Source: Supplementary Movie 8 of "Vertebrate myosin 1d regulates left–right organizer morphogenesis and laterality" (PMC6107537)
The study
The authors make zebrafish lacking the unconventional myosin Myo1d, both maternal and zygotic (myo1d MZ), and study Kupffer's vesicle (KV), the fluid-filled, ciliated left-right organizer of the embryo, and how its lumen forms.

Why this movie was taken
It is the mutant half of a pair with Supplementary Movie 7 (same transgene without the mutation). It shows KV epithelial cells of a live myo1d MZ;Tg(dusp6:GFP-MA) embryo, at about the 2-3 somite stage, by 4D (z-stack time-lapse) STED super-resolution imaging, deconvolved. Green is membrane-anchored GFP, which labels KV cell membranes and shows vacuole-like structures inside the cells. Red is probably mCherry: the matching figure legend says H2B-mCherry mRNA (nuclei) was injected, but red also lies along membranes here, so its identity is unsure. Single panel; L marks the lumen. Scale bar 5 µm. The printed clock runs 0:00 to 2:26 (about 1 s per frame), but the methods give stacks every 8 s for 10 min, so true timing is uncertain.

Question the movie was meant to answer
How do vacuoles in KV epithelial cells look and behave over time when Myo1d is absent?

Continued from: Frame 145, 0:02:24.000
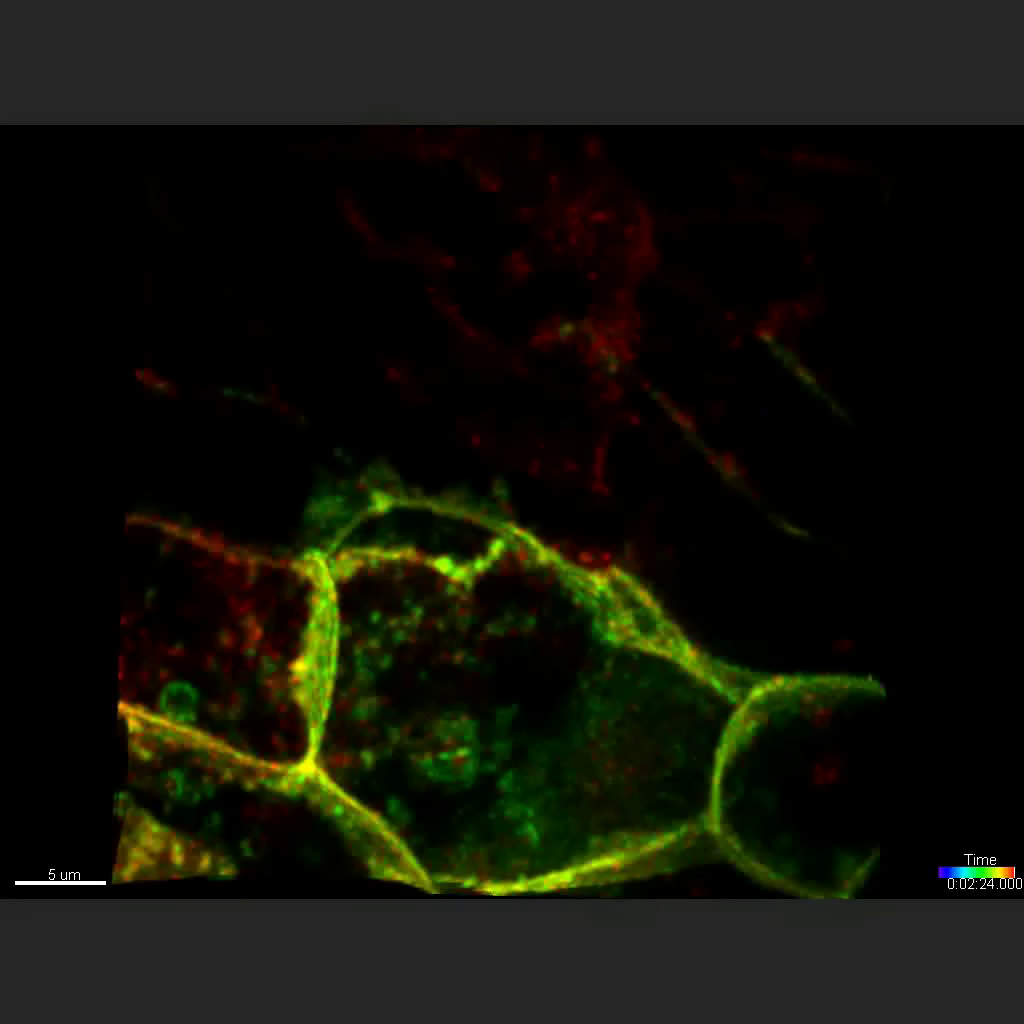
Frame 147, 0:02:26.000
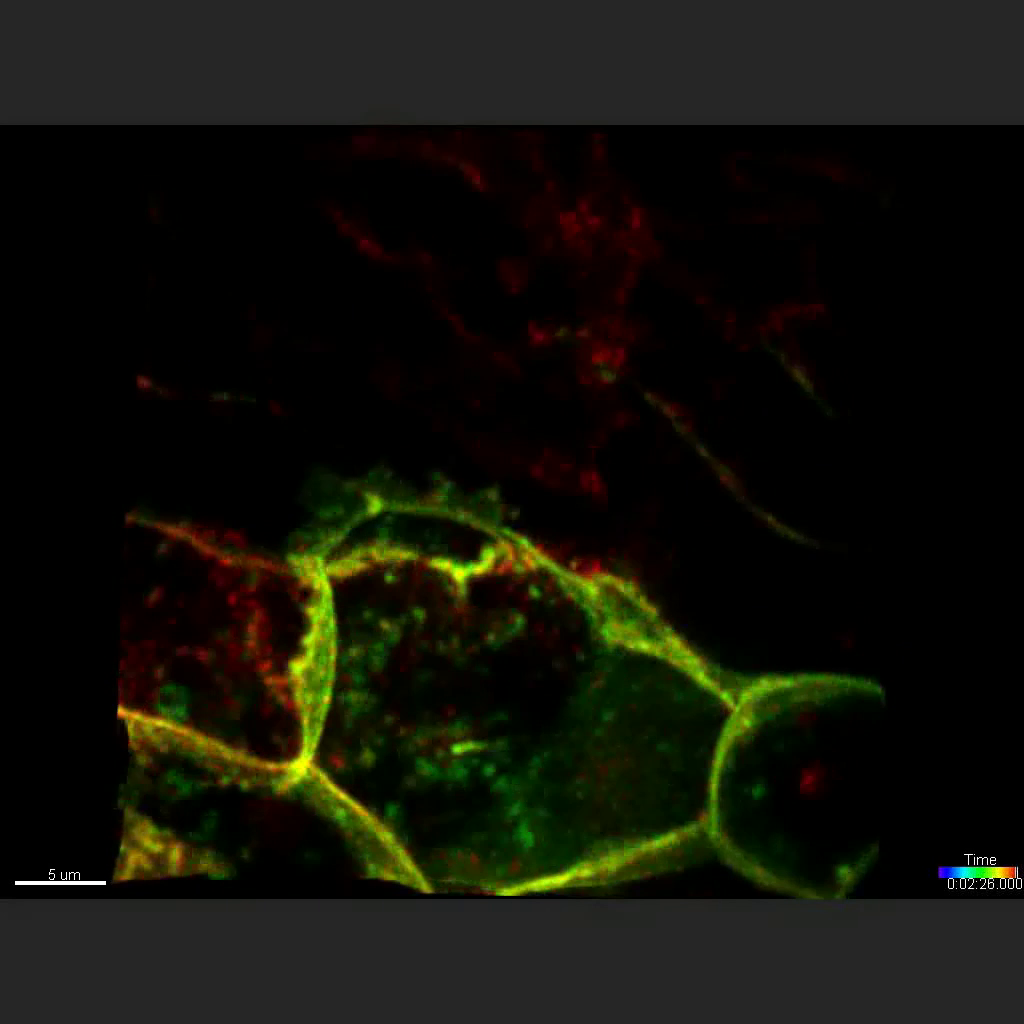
The mutant cell's largest vacuole drops out of view without reaching any membrane. Its granular patch, about 3.5 µm across, fades over two successive time points, leaving scattered puncta and a bright membrane-GFP streak nearly 2 µm long. The streak was already faintly present inside the patch, so it is probably a tubule or fold on the vacuole's cap rather than a remnant of sudden collapse. The vacuole has probably moved out of the imaged depth: the neighbouring cell's 2 µm ring also blurs at the last time point, while the nearby junction shifts less than 0.5 µm. True collapse cannot be excluded, because the movie ends before a ring could return.

The strand at the far border stays connected at both ends, and a short spur extends inward from its knob, so the enclosed space persists and a cell boundary remains a reasonable reading.

Across the movie, vacuoles without Myo1d form, persist and jostle, and none visibly opens into the lumen while the lumen is in view. Impaired delivery is a possibility that needs the control for comparison.

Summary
Kupffer's vesicle is thought to expand as its epithelium secretes chloride and water follows; vacuoles may add fluid and membrane if they fuse apically. In these Myo1d-lacking cells, membrane GFP shows vacuoles beside intact lateral borders at clock 0:00: one about 3.5 µm wide, with smaller rings in the neighbouring cell. The large vacuole persists for most of the movie. It mostly follows the moving tissue, but drifts about 1–2 µm away from nearby borders around 0:44, 1:11 and 1:41 and back toward the lateral border around 1:23. Puncta repeatedly gather beside it and scatter. Its outline breaks up at 1:52, returns as a ring by 1:59–2:07, turns patchy and is lost by 2:26. That earlier recovery makes a changing optical section likelier than rupture. In the neighbour, a roughly 2 µm ring repeatedly sharpens and fades, and from about 1:27 it mostly rests against the border continuous with the originally lumen-facing membrane, without visibly fusing. Meanwhile the borders fold, tilt and reconnect, and the dark lumen profile shrinks from about 130 µm² to 75 µm² by 0:44 and 10 µm² by 1:33, and is gone by 1:59.

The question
The movie answers this partly. Without Myo1d, KV cells still make round, membrane-bound vacuoles with dark, probably fluid-filled interiors (0:00, 0:55, 1:33). The largest neither grows nor shrinks consistently. It is mobile, but its movement relative to the borders reverses (1:11, 1:23), resembling jostling more than a directed run. In the paired control (Supplementary Movie 7) the clearest vacuoles are about 2.3 µm across, so the mutant's largest is roughly one and a half times as wide, in line with the authors' own legend that mutant vacuoles are larger.

No vacuole visibly fuses with the lumenal membrane, but that absence is weak evidence. The lumen leaves view, timing is uncertain, and one cell supplies most observations. Vacuoles in the control STED movie do not visibly fuse either, so this pair separates the genotypes by size, not by seen delivery. In the confocal pair (Supplementary Movies 5 and 6), a large compartment beside the control lumen opens into it by about 14 min, while a large one in the mutant stays closed through 19 min. This suggests slower delivery, from one example each. A defect in movement needs tracking across more embryos.

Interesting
The lateral border appears to shorten from about 19 µm (0:00) to 9–12 µm (1:33–2:26), while the cell's narrow junctional end gives way to an oblique edge nearly 10 µm long (1:59, 2:26). KV cells do expand their apical surfaces as the lumen grows between 2 and 8 somites (PMC5800858), but the simultaneous loss of the lumen profile makes a different section through a tilted cell likelier. Confidence is moderate; segmenting whole cells in 3D with an apical marker would decide.

The large vacuole's reversing motion suggests weak tethering, with cytoplasmic flow or other motors pushing it. I am moderately sure it moves relative to the border, but unsure of the cause. Tracking it in 3D against the nucleus and junctions, with actin or microtubule inhibitors and in controls, would test this.

The neighbour's ring rests at the border for much of the second half. If that border is apical, the mutant may dock vacuoles but fail to fuse them. Confidence is low, because projection could fake contact; an apical marker with a lumenal dye would test it.

The far strand closes off a space nearly 10 by 3 µm (2:24–2:26). It may be another cell's edge or a fluid-filled gap between cells. A cell boundary seems likelier, with low to moderate confidence; mosaic membrane labelling plus an extracellular dye would separate them.

